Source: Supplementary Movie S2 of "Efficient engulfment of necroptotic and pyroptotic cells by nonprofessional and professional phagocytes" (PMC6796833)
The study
The authors induce defined types of cell death in cultured cells, mix the dying cells with live cells (ordinary neighbours or professional phagocytes) and ask whether and how the live cells deal with them.

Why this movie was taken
To follow contacts between live and necroptotic cells of the same line over time. Live cells are mouse L929 fibroblasts lacking MLKL (resistant to necroptosis) and expressing lifeact-EGFP (green, actin filaments). The other cells are L929 cells in red that can undergo necroptosis. The supplement says the red is PKH26, a membrane dye; the main text describes RFP-KDELR1, an endoplasmic reticulum protein, for the related still images, so the red label is unsure. In the main text necroptosis is induced with TNF plus the caspase inhibitor zVAD; the movie caption does not restate this. Grey appears to be transmitted light. Single panel. The printed clock runs from 0 to 10:58:00, read as hours:minutes:seconds, about 2 min per distinct frame; frames appear duplicated. Scale bar 10 µm.

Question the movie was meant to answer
How do live green cells behave towards neighbouring red cells, and what becomes of the red cells?

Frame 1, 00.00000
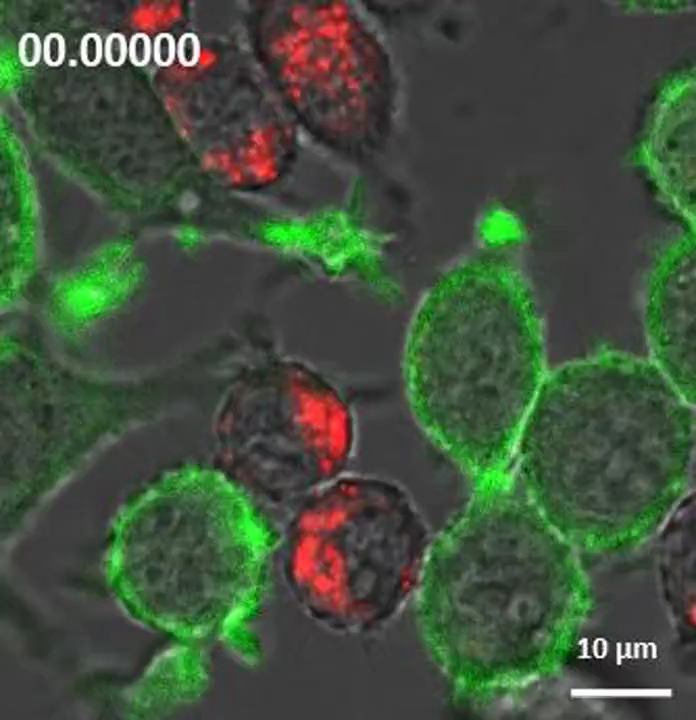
Two versions of the same mouse fibroblast line share this dish, and they differ in whether they can die by necroptosis. In necroptosis, TNF receptor signalling with caspases blocked lets RIPK1 and RIPK3 activate MLKL, which permeabilises the plasma membrane, so the cell swells and ruptures. The lifeact-EGFP cells lack MLKL and should survive that signal; the labelled partners can execute it. Fibroblasts are not professional phagocytes, but many can engulf dying neighbours by pushing actin-driven membrane around them, and the experiment asks whether these do.

The live cells have a continuous actin cortex, and several carry actin-rich protrusions; some are rounded while others are spread with long processes. The necroptosis-competent cells still have sharp outlines and textured cytoplasm, with no obvious ballooning or rupture, so either they have not reached membrane failure or the death signal has not yet acted. Their label sits in granules and patches to one side of the cell, which suggests internal membranes but does not settle whether it is PKH26 or the ER protein.

Two of them touch each other between live cells. One live neighbour has denser cortical actin on the side facing the lower one, possibly a response to contact, though ordinary ruffling would look similar. No actin cup surrounds either cell yet.

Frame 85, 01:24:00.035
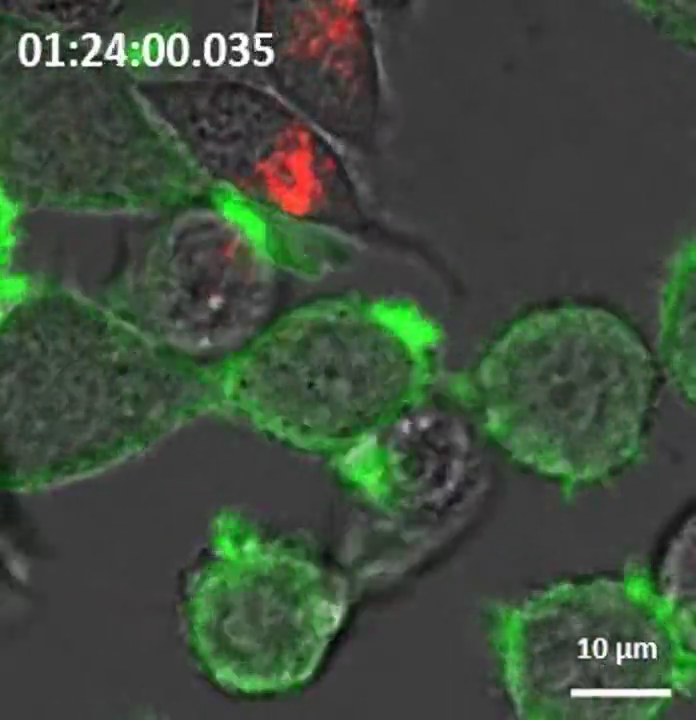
The live fibroblasts grip the rounded labelled cells with actin and then pull one of them out of shape. By 28 min neighbours hold the lower one in a dense actin cradle while its outline is still sharp; until 42 min they flatten it, its label pressed to one side of a round unlabelled region that is probably the nucleus. Once the grip loosens it re-rounds and swells to about 16 µm by 46 min, from about 14 µm. Between 50 and 58 min, under an actin meshwork, it turns coarsely granular, which fits membrane failure. The actin thins by about 70 min, so this cup does not close. From 74 min two neighbours take hold again. At 80 min the corpse and the actin gripping it are drawn out over about 20 µm, and by 82-84 min a pale, folded sac is strung between live cells beside a dark granular remnant. Traction probably tore it open, although a focus change at 82 min hides the exact moment.

The upper cell gets actin crescents at 30-40 min and again from 58 min, is granular by 66 min and then pales, partly through focus.

Contact precedes visible collapse, perhaps because phosphatidylserine is already exposed, as it is before membrane permeabilization in other necroptosis work that included L929 cells (PMC5501695); mechanical damage is also possible. The spread labelled cells remain intact, so death is not synchronous.

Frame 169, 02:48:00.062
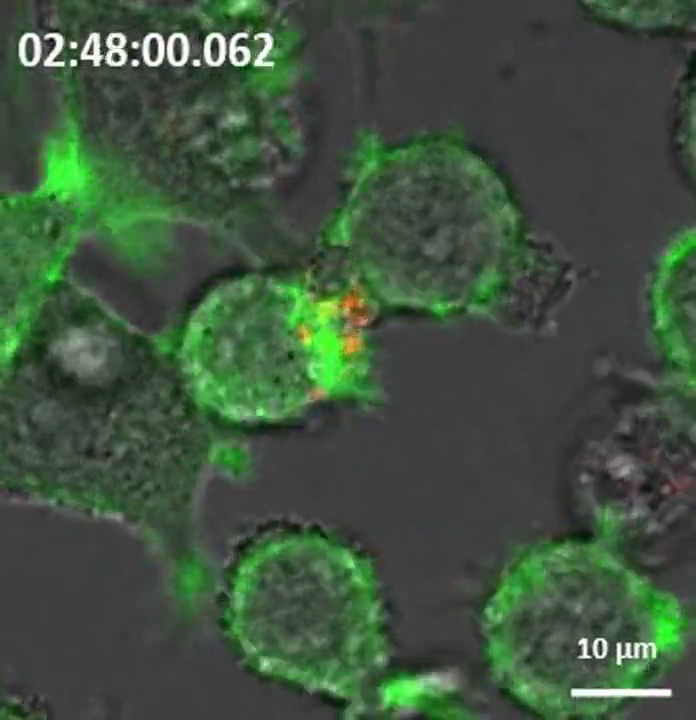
Live MLKL-deficient fibroblasts are taking a dying neighbour apart between them rather than swallowing it whole. Until about 1:34 the corpse's folded sac stays strung between live cells; the lower one lets go by 1:32. The labelled remnant is compact again at 1:38, about 11 µm across, so its label had gone out of focus rather than leaked. One neighbour pushes an actin lobe into its unlabelled half at 1:40-1:44 and holds dense actin against its labelled half from 1:56. Labelled granules appear on that cell's side of the actin from about 2:16, and by 2:48 only scattered fragments remain. This fits partial engulfment or nibbling, although one focal plane cannot prove that the granules are inside. A second live cell touches the far side with an actin tip at 2:16-2:20. Unlabelled granular residue lies between the two cells, and another clump, about 6 µm across and of unknown origin, rides on the second cell's far flank from 2:12.

Other labelled cells die on their own schedules. A spread one rounds up by 1:38 and later becomes granular debris. Another, near the right edge, is a swollen sphere about 19 µm across at 2:38-2:40, with a clear rim around a granular interior; the rim is gone by 2:44, consistent with ballooning and membrane rupture, although focus shifts too. The live cells keep intact cortices.

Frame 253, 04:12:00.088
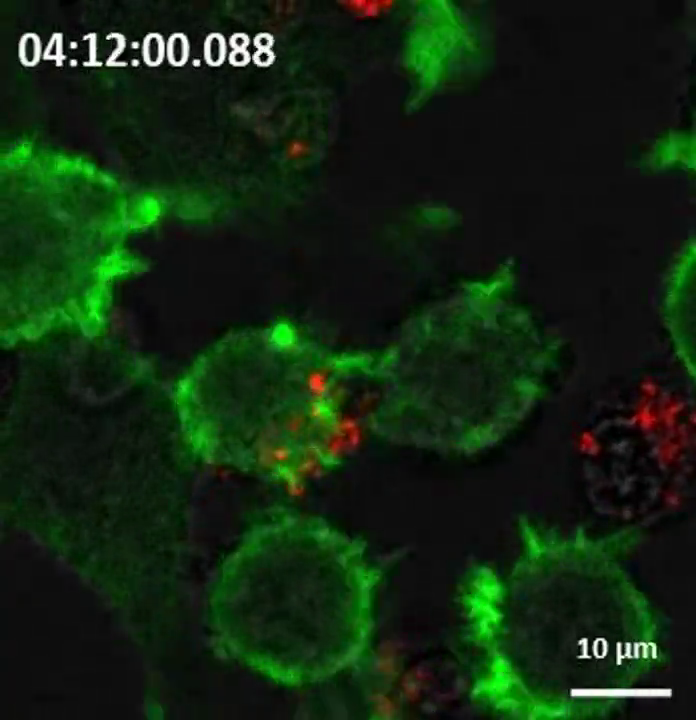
The live fibroblast now seems to be drawing fragments of its dying neighbour inward. Its dense actin wedge persists to about 210 min, then breaks into small patches, while labelled granules spread along its flank. By 252 min several lie within its outline, away from the contact. Actin clearing as cargo moves inward is what closing phagosomes do in other cells, so uptake of pieces is now more likely, although granules lying above or below the cell remain possible. A cluster still sits outside, so clearance is incomplete.

A second labelled corpse, about 9 µm across, comes into view at 3:06 in the gap beside the thin spread live cell. Actin of that cell and its neighbour borders it at 3:32-3:50, and by 3:54-4:02 a granular body, probably the same one, appears inside the spread cell's outline. It could be entering the cell or sliding over it.

Uptake is otherwise selective or slow. The corpse near the right edge is granular and labelled again from about 198 min, so its blurred outline was partly focus, but it is now about 16 µm across rather than 19, which fits collapse. The live cell below extends actin spikes toward it but does not enclose it. Another labelled corpse, near the bottom, also remains unenclosed. Live cells keep intact cortices throughout, as expected without MLKL.

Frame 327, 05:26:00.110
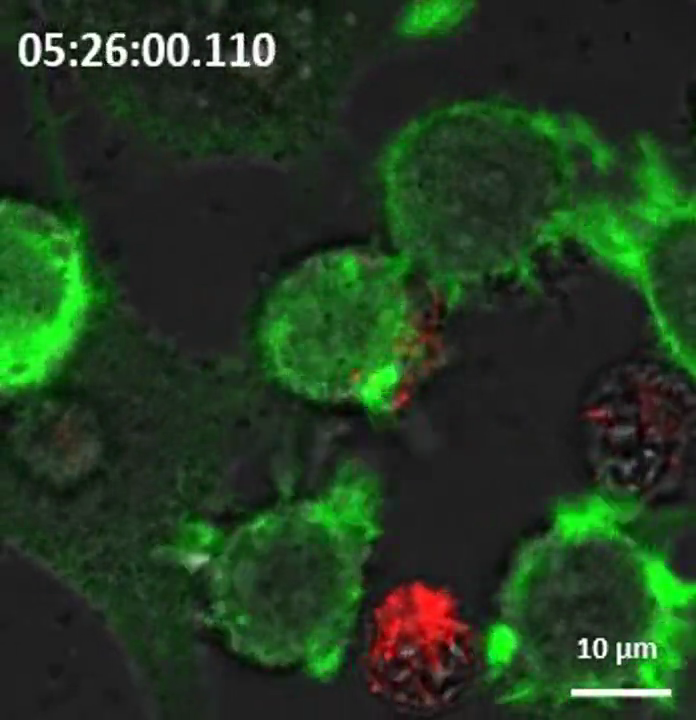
The live fibroblasts keep probing the corpses with actin but do not complete an engulfment in view. The central cell holds dense actin against the fragments until about 4:48, then from 4:52 extends broad, short-lived protrusions past them. By 5:26 it has rounded up, and most granules form a cap along its margin, facing the live neighbour. That weakens my earlier reading of inward transport: many granules were probably on the surface and swept aside, though cell rotation could also move them. A few may still be inside.

The lower corpse shows the same hesitation. Two live cells flank it with actin sheets at 5:14, resembling the arms of a cup, but by 5:26 these have withdrawn and it lies exposed, granular and strongly labelled. Size, or weak tethering to the corpse, might limit these non-professional phagocytes.

The round body inside the outline of the thin spread cell stays there through the interval, clearly labelled at 4:26-4:56 and faint by 5:26, when it is roughly 7 µm across. Lasting more than an hour, this is the best candidate here for uptake of a whole small corpse, but one resting on or under so thin a cell could look the same.

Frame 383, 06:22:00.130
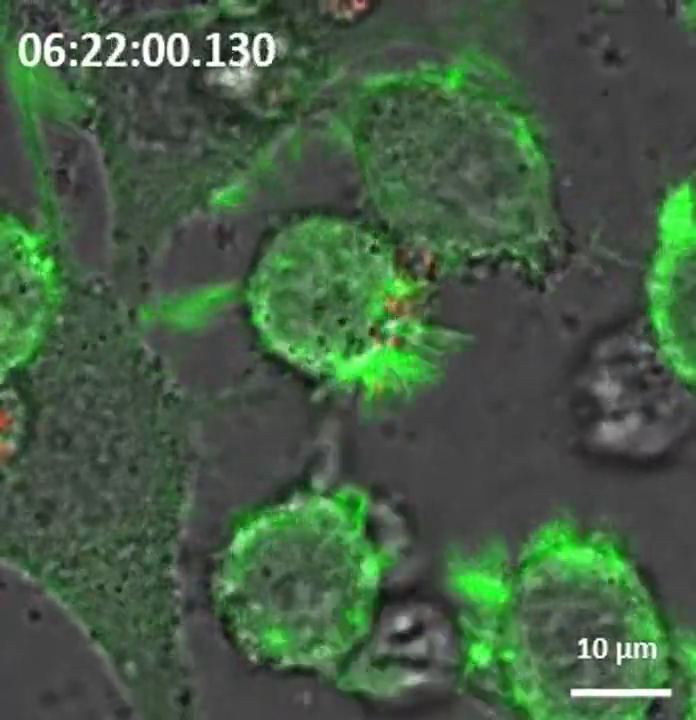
The central live fibroblast keeps working on its neighbour's remains but makes little progress. It throws out actin fans and spikes through the granule cap from 5:36 onward, and at 6:22 a broad spiky fan still sits among the granules. These stay clustered at the same margin, and no clear inward stream follows. That favours material stuck to the surface and being repeatedly probed, though a few overlapping granules may be inside.

The lower corpse's right-hand live neighbour tries twice more. At 5:38 it presses a dense actin band about 10 µm long along the facing side, then lets go by 5:46; at 5:58-6:02 it sweeps a broader sheet partly over the corpse, whose label fades near the edge of view. By 6:14-6:22 a pale granular body is still there, with an actin sheet from the left neighbour beside it, probably the same corpse without visible label. The right-hand corpse also loses visible label by 6:04 but remains unenclosed. Its blurred outline makes focus a likely contributor, alongside possible loss of labelled membrane.

The body associated with the thin spread cell, now at the left edge, is more strongly labelled. Its continued association is compatible with uptake, not proof.

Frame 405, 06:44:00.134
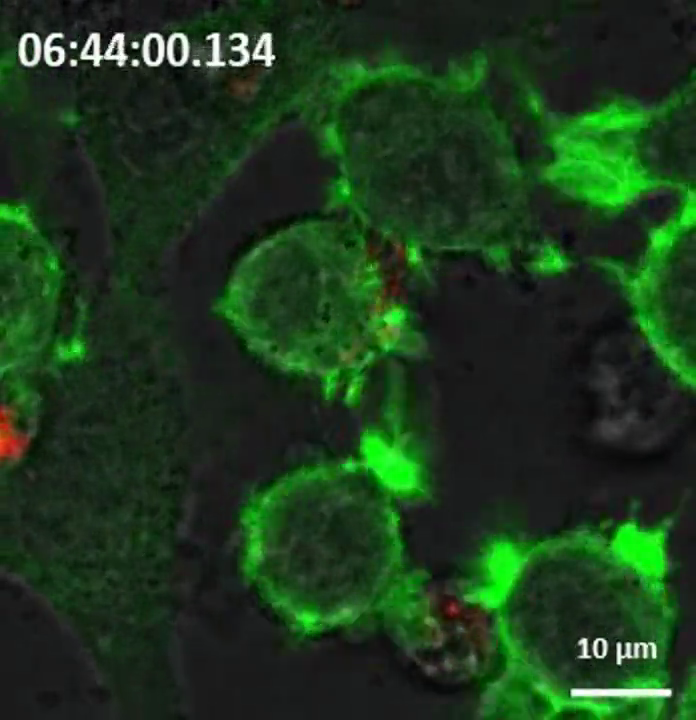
The live fibroblasts are again closing on the lower corpse from both sides. The pale body beside the left neighbour shows faint label at 6:32 and strong granular label by 6:36, so it is probably the same corpse, and its apparent loss of label is better explained by focus or rotation than by leakage. At 6:36 it sits largely free of actin; by 6:44 the left neighbour has an actin-rich extension over its near side and the right one presses a dense actin knob against it. This resembles an early cup shared by two cells, but similar arms withdrew before, and it is not enclosed.

Much of the protrusive activity is not aimed at corpses. A broad actin fan fills the gap between the two left-hand live cells from 6:32 to 6:40, then collapses to a dense knob, probably ordinary ruffling and retraction. Another, pointing toward the right-hand corpse at 6:26, is gone by 6:32.

The central fragments stay wedged between two live cells, with no clear inward movement.

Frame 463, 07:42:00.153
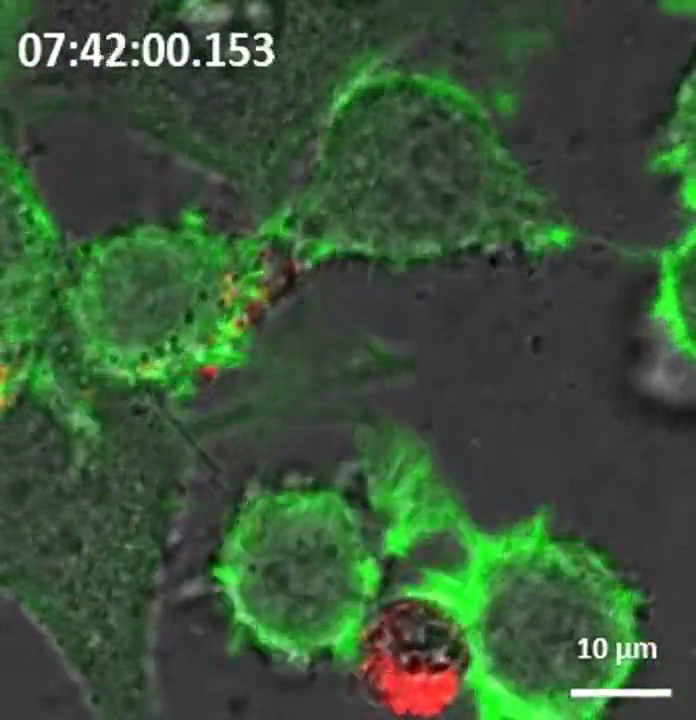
The two lower live fibroblasts renew their attempt on the corpse between them, after first letting go. At 6:54 it shows almost no label, yet by 7:04 it is strongly labelled again, so it still holds labelled membrane, and focus or rotation explains the dips. It sits largely exposed at 7:12. The right neighbour then sends a fan toward it at 7:24, a dense actin cap covers its upper side at 7:32, and by 7:42 actin from both neighbours flanks it. Its strongly labelled lower half remains bare, so this is another partial cup, and the two cells may be competing for a target about 10 µm across.

The central cell migrates toward its left-hand live neighbour. Their protrusions meet around 7:04-7:12, and the cells are in close contact by 7:24. Most granules travel with it, now strung along its rear and lower margin, which indicates firm attachment or partial uptake. Some still bridge to the upper live cell, probably held by sticky membrane remnants.

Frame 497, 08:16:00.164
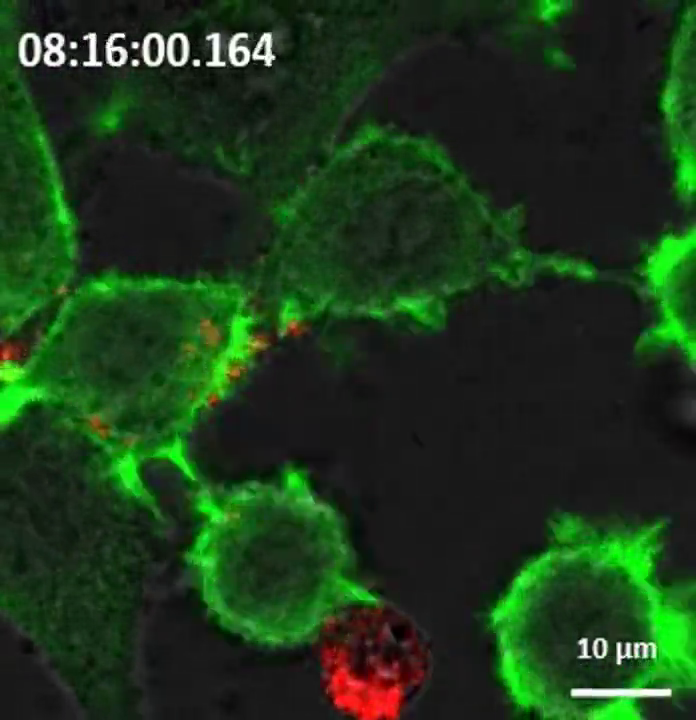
The shared cup on the lower corpse falls apart, and only one live fibroblast keeps hold of it. The right neighbour's actin cap is gone by 7:48, and by 8:04 that cell has drawn away, though it still ruffles on other sides. The left neighbour presses a dense actin knob onto the corpse at 8:00-8:04 and at 8:16 reaches a thin actin tongue over its upper edge. Most of the corpse stays bare, so adhesion and probing work but the cup does not advance around it. Its label vanishes at 8:00-8:04 and returns by 8:10, again arguing against permanent leakage.

The central cell flattens from round to polygonal, with a sharper cortex, and extends actin processes toward the live cell below by 8:16. A few labelled granules now lie inside its cortical actin band, while others remain on or beyond it. That modestly strengthens the case for uptake of small fragments, although granules on top of the cell could look the same. Fragment size may decide what these fibroblasts can ingest.

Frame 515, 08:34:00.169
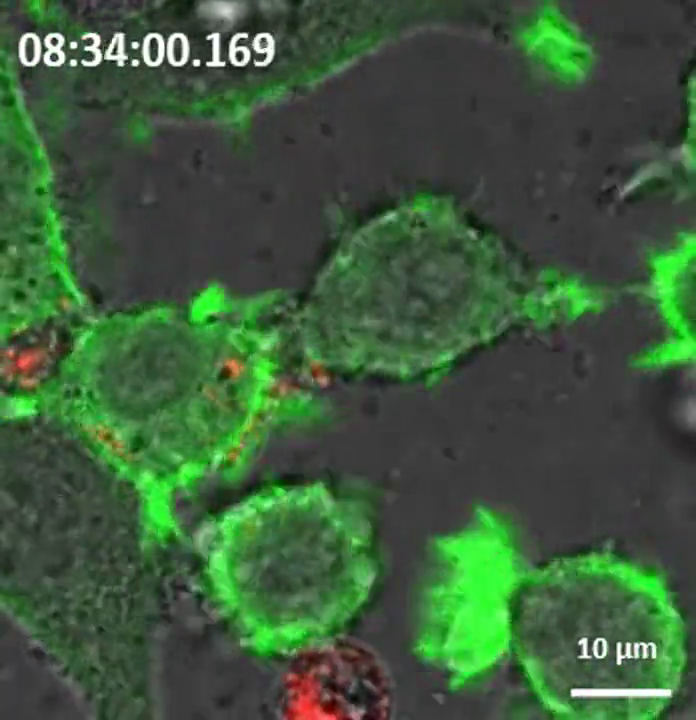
The lower right live fibroblast abruptly redirects its actin assembly toward the corpse side. Its protrusions point away from the corpse until 8:28; by 8:30 a spiky sheet has burst from the facing flank, and at 8:32-8:34 it is about 8 µm deep and 15 µm or more along the flank, while actin on the opposite flank has thinned. Such a fast switch suggests local Rac-Arp2/3 activation, probably drawing on a limited actin pool. The sheet stops short of the corpse, so attraction to it is possible, but spontaneous ruffling fits equally well.

The left neighbour has withdrawn its tongue by 8:22 and only abuts the corpse, which remains bare, sharply outlined and labelled.

In the central cell, a few labelled granules stay inside the cortical actin band throughout, modestly favouring uptake of small fragments; others still bridge to the upper live cell. The labelled body at the left edge now looks wedged between two live cells, which weakens my earlier suggestion that it had been engulfed, if it is the same body.

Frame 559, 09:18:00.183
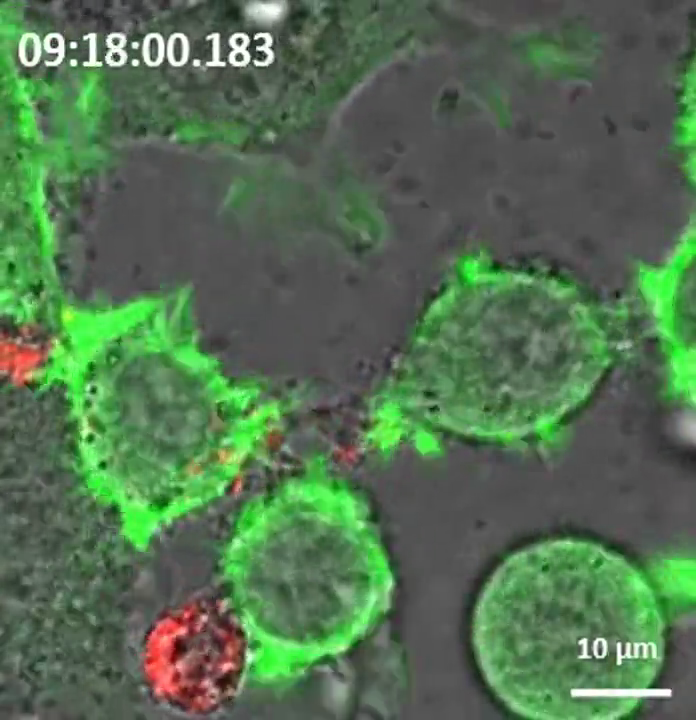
The lower right live fibroblast abandons its protrusions and rounds up. Its actin sheet shrinks into a cortical cap by 8:48, and by 9:18 the cell is a smooth sphere about 20 µm across, with diffuse lifeact and no clear nuclear outline. Mitotic rounding is the likeliest explanation; stress or swelling could look similar, and no division is visible yet. This cell is therefore out of the contest for the corpse.

The corpse swings about 15 µm around its remaining live neighbour, from beneath it to that cell's left flank. It stays in contact, which suggests adhesion with enough slack to pivot. Dense actin abuts it at 9:18, but it remains sharply outlined, labelled and unenclosed.

This same neighbour meets the central cell through an actin bridge at 9:04 and contacts it by 9:12. Between the central and upper live cells, the remnants are stretched into a granule string, with actin tips gripping both ends, so pulling by the two cells may be breaking up the debris. Labelled granules persist inside the central cell's cortex, again favouring uptake of small pieces.

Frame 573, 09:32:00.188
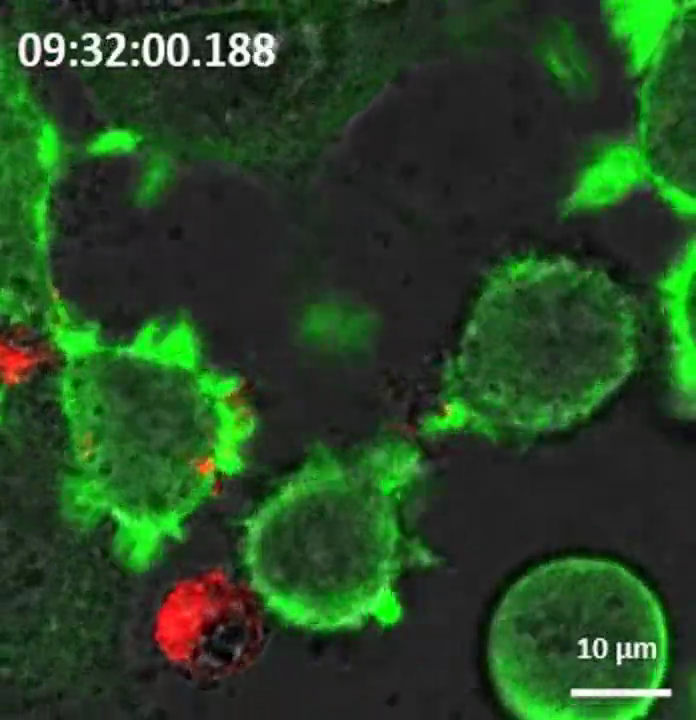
The two live fibroblasts pulling on the shared debris have now torn it apart, which supports my earlier guess that traction fragments it. The granule string opens a gap by 9:24, and each cell keeps a share. The upper cell rounds up and retracts with labelled granules stuck to its narrow actin tip. The central cell builds a dense actin lobe with granules along its outer edge. One strongly labelled clump stays on the cytoplasmic side of that lobe, compatible with uptake of a small piece, though most debris remains outside.

The corpse's live neighbour turns its effort elsewhere. Its dense actin leaves the corpse side, and by 9:30 it sends a protrusion toward the debris held by the upper cell. The corpse is left bare, barely touching it, with label concentrated in one half beside a dark granular hollow, perhaps through rotation or collapse of internal membranes.

The rounded cell stays spherical without a cleavage furrow, so mitosis remains likely but unproven.

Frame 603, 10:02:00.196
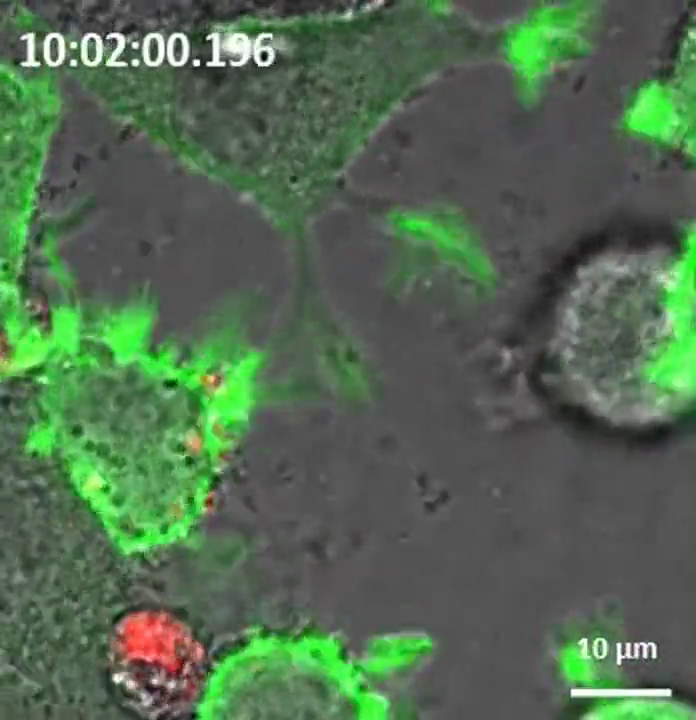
A live fibroblast briefly gets actin over the corpse, but this attempt fails too. The central cell extends spikes toward it at 9:36, actin overlies the corpse at 9:42, and at 9:48 a dense knob presses on its upper edge. By 9:52 the actin has gone and the label has returned, so the dip again does not mean permanent leakage. The lower neighbour then moves away with the corpse still abutting it, which points to adhesion without cup closure.

Small fragments fare better. In the central cell, labelled granules sit on the cytoplasmic side of the cortex from 9:42 to 10:02, alongside others outside. This persistence again favours uptake of small pieces.

The upper cell rounds further and leaves unlabelled residue beside it. Its lifeact fades by 10:02, probably because it lifts as the focus shifts toward the substrate, though injury is not excluded. Meanwhile a spread live cell shows a thin, fan-tipped process reaching toward the central cell, probably ordinary exploration. The suspected mitotic cell is leaving view with no division seen.

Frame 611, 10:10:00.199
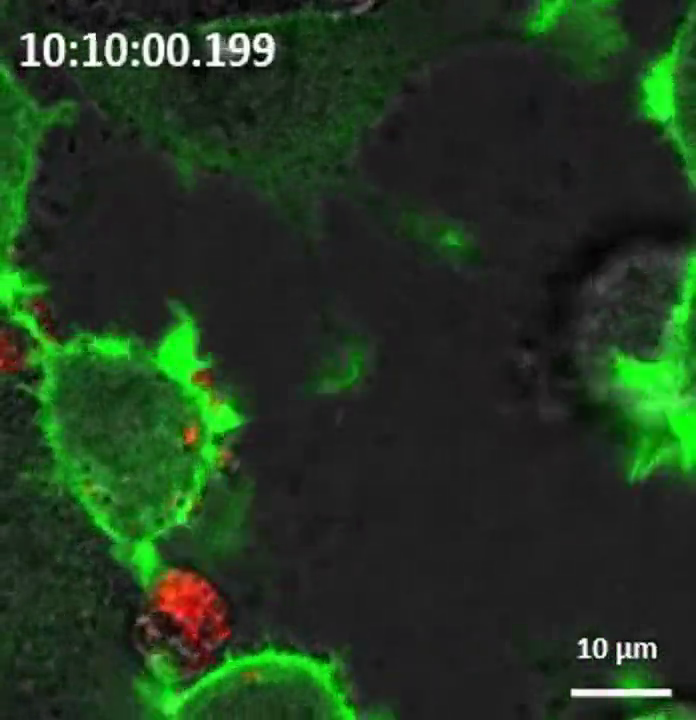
The central live fibroblast has caught the corpse again, and this time the contact appears to carry force. From its lower pole it grows a narrow actin process at 10:04-10:06, which touches the corpse by 10:08. By 10:10 the process is shorter and the corpse has shifted several micrometres toward this cell. Contact followed by shortening suggests that the process adheres and actomyosin reels it in, as in other cells that pull on particles. The lower neighbour, however, also has actin at the corpse's far side by 10:10 and could be pushing. The corpse is held by both cells but still mostly bare, so this is capture, not engulfment.

In the central cell, a labelled clump stays inside the cortical band while the actin lobe outside it splits into narrower spikes. It remains there even as the focus appears to rise from the substrate, modestly favouring true uptake. Other granules still stick outside. The spread cell's thin process is no longer visible, through retraction or that focus change.

